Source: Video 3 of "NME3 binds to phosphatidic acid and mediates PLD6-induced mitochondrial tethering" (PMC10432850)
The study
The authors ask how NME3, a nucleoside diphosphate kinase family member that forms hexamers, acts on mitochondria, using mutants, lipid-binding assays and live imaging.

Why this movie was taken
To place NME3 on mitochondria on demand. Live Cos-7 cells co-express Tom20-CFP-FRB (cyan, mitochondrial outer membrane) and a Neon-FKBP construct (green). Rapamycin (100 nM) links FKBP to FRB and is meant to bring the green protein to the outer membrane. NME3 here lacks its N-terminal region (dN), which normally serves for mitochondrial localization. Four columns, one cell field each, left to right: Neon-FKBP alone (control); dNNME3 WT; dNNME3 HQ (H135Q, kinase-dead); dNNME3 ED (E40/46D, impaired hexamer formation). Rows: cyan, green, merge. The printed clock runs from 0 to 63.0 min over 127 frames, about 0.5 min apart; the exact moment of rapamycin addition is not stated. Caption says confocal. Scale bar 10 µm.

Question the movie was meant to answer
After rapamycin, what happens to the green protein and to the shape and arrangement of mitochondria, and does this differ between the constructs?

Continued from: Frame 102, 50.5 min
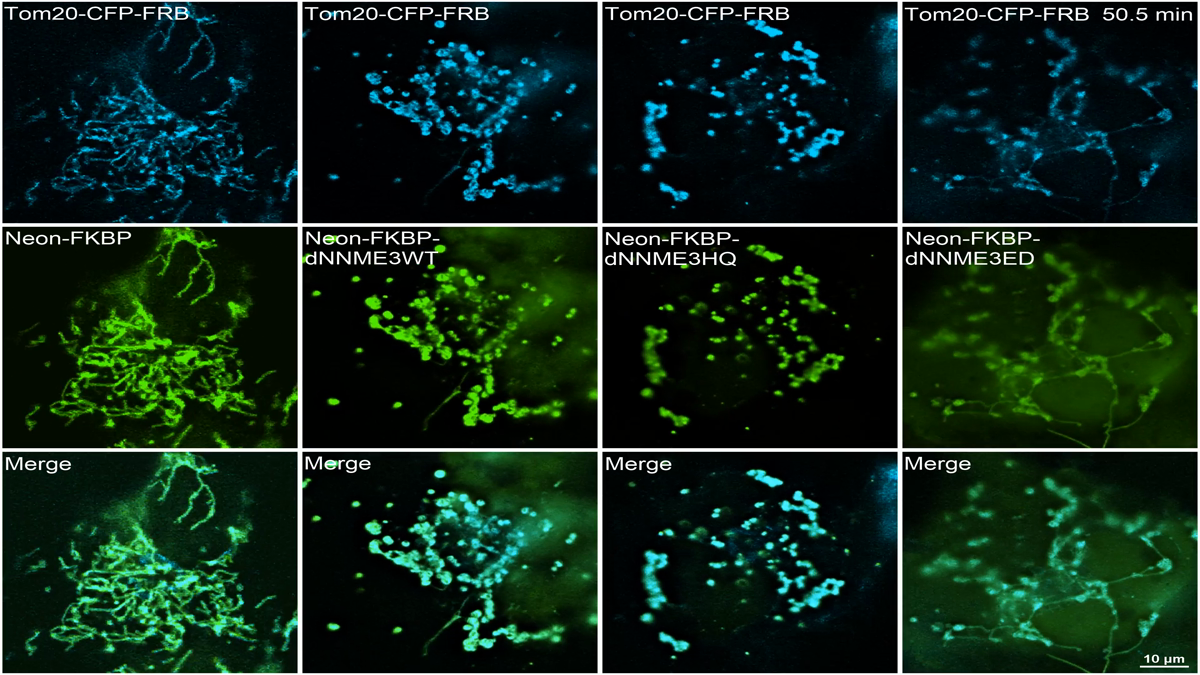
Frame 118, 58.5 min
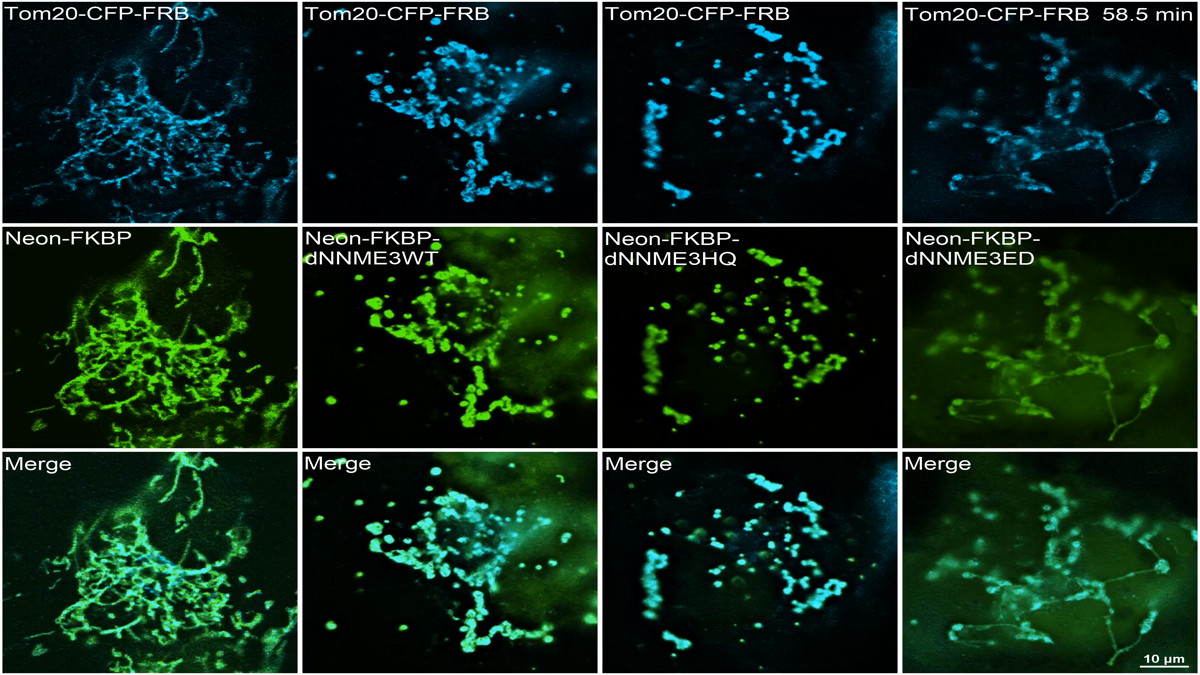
Mitochondria carrying dNNME3 WT hold their clustered state, and the last obvious tubule draws back toward the cluster. The long strand folds at about 52 min into a bent, branched thread, which shortens over the next minutes until only a short hook remains beside the lower cluster at 58.5 min. It therefore retracted rather than simply leaving focus, perhaps because motors let go or adhesion gathered it in. The rounded WT bodies and the HQ clumps stay nearly in place, which again fits lasting contacts that do not need kinase activity.

Control mitochondria keep remodelling. The forked thread over the nucleus parts at about 52 min, looks joined again within a minute, and then its lower end curls and crumples. This could be fission and fusion or changing overlap. By the end, outer threads give way to short hooks and small rings, perhaps from light stress, while the main network becomes a finer branched mesh. Still, no thick knots form.

ED mitochondria keep compact upper nodes and a clear beaded ring, while the descending tubule forks at its end, one arm leading to a neighbouring clump. Straight, thin tubules still link the nodes, so compaction leaves bridges between clumps that scarcely move.

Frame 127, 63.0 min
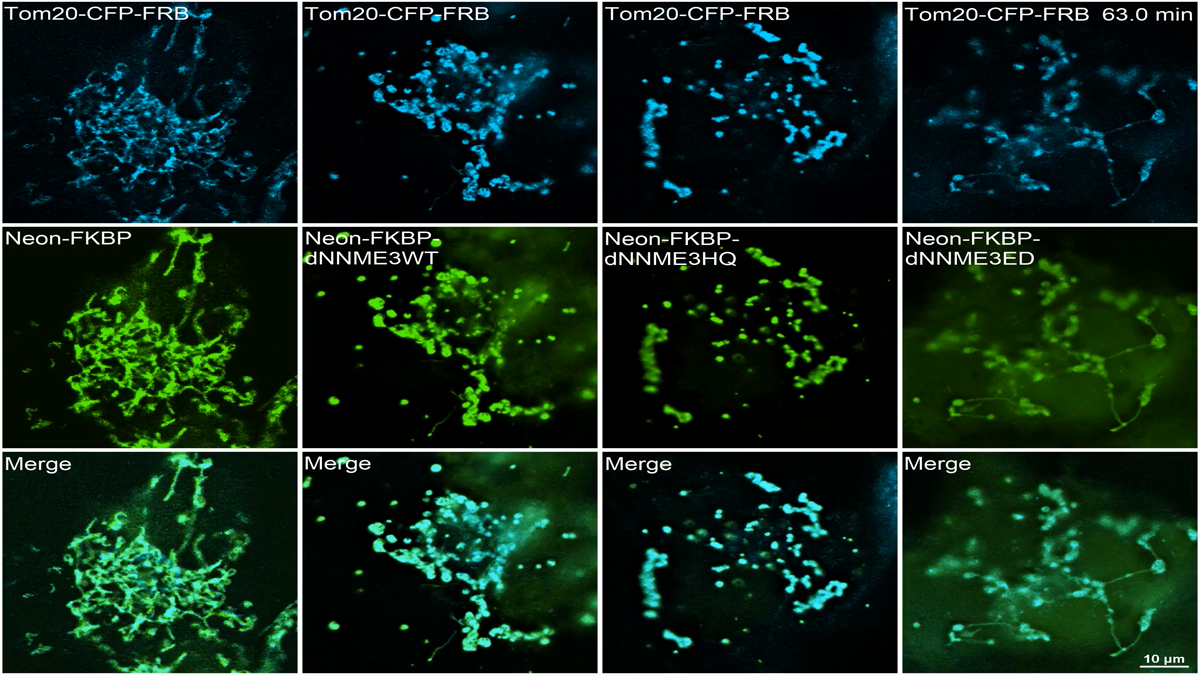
Mitochondria carrying dNNME3 WT or HQ end the movie as lasting clusters of compact bodies, and the HQ clusters barely move in these last minutes. In the WT cell, a fine, bead-tipped tubule runs down from the lower cluster at 62.5 and 63.0 min, where none was seen at 62.0 min. Such speed suggests that microtubule motors still draw membrane out of a largely immobilized cluster, though a tubule entering focus would look the same.

Control mitochondria lose several long outer threads and become a denser network of shorter, crooked branches, perhaps through fission or late light stress. Yet they remain mobile: from about 60 min a slender tubule stretches across the nuclear region toward the upper threads, though fusion is not shown. ED keeps its blurred upper nodes and thin straight links, and the descending tubule now meets a neighbouring clump's strand in a V.

By the end the ED network is about as compact and as still as WT, so it differs here mainly in starting later and keeping more straight links. Together, clustering needs NME3 but not its kinase activity, and weakened hexamers delay it rather than abolish it. One cell per construct, unmeasured loading and possible multivalent Tom20 cross-linking limit that conclusion.

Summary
Rapamycin links each Neon-FKBP protein to FRB on Tom20, so the movie tests what NME3 does once it is held on the mitochondrial outer membrane. At 0 min all the proteins are unrecruited and all four cells have branching tubules. After rapamycin (labelled at 120 s), Neon signal traces mitochondria by 2.0–2.5 min in every cell, and Tom20-CFP dims in step, as expected of energy transfer. By 8.5 min dNNME3 WT and HQ tubules thicken into knots and clumps. By 14.5–27 min these form chains and packed rows, which then stay nearly in place to 63 min, while WT clusters still put out occasional thin tubules. Control mitochondria stay slender and mobile, though they end shorter and more crooked. ED keeps a mesh longer, begins to coarsen by about 14.5 min, has lost as much tubule length as WT and HQ by 27 min, and ends as still, beaded nodes joined by thin strands. The simplest working model is that oligomeric NME3 holds outer membranes together without needing kinase activity. The movie shows the resulting arrangement, not the molecular contacts.

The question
The movie answers the recruitment part clearly: comparing 0 with 2.0–3.0 min, all four proteins reach mitochondria. It answers the shape part partly. WT and HQ mitochondria compact and cluster (8.5, 14.5 and 27 min) and stay clustered (50.5 and 63 min), whereas control mitochondria remain filamentous and keep about 80% of their traced length at the end, against 20–30% in the three NME3 cells. Recruitment alone is therefore insufficient, and kinase activity appears dispensable. ED is delayed, not inactive. Its mutation weakens the contact between two trimers [PMC10938004], so residual hexamers or trimers could still link membranes, or cross-link Tom20 through several FKBPs. In other work, catalytically dead but not oligomer-defective NME3 restored mitochondrial dynamics in patient cells [PMC10938004]; this ED cell shows a milder difference. The constructs also lack the N-terminal region that binds phosphatidic acid [PMC10938004], so clustering here does not need that binding. One cell per construct, unmeasured loading and changing focus limit the conclusion. Fusion is not demonstrated.

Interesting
1. Isolated WT mitochondria round up without a visible neighbour, and many bodies show Tom20 rims (27–50.5 min). One tubule may fold and adhere to itself, or the organelle may swell. I am sure of the rounding, not the cause. Electron tomography, with matrix and membrane-potential markers, would separate these.

2. Tom20 beside the nucleus starts Neon-poor in the control, WT and HQ cells (3 min). In WT it gains Neon steadily and its tubules become rounded bodies only late (27–42.5 min), so shape follows NME3 loading within one cell. The control's patch fades much more slowly and may not be mitochondrial. I am fairly sure of the order, less of the causes. A matrix marker, with Golgi and lysosome markers, and titrating FKBP against FRB would test this.

3. Thin tubules emerge beside the lower WT cluster (50.5 and 63 min); the first visibly folds and draws back between 52 and 58.5 min. Microtubule motors may pull membrane out against adhesion, as KIF5B does in other cells [PMC7478960]. I am fairly sure of the tubules and the retraction, but the motor role is a guess. Volumetric imaging with a microtubule label, nocodazole or kinesin-1 inhibition would test it.

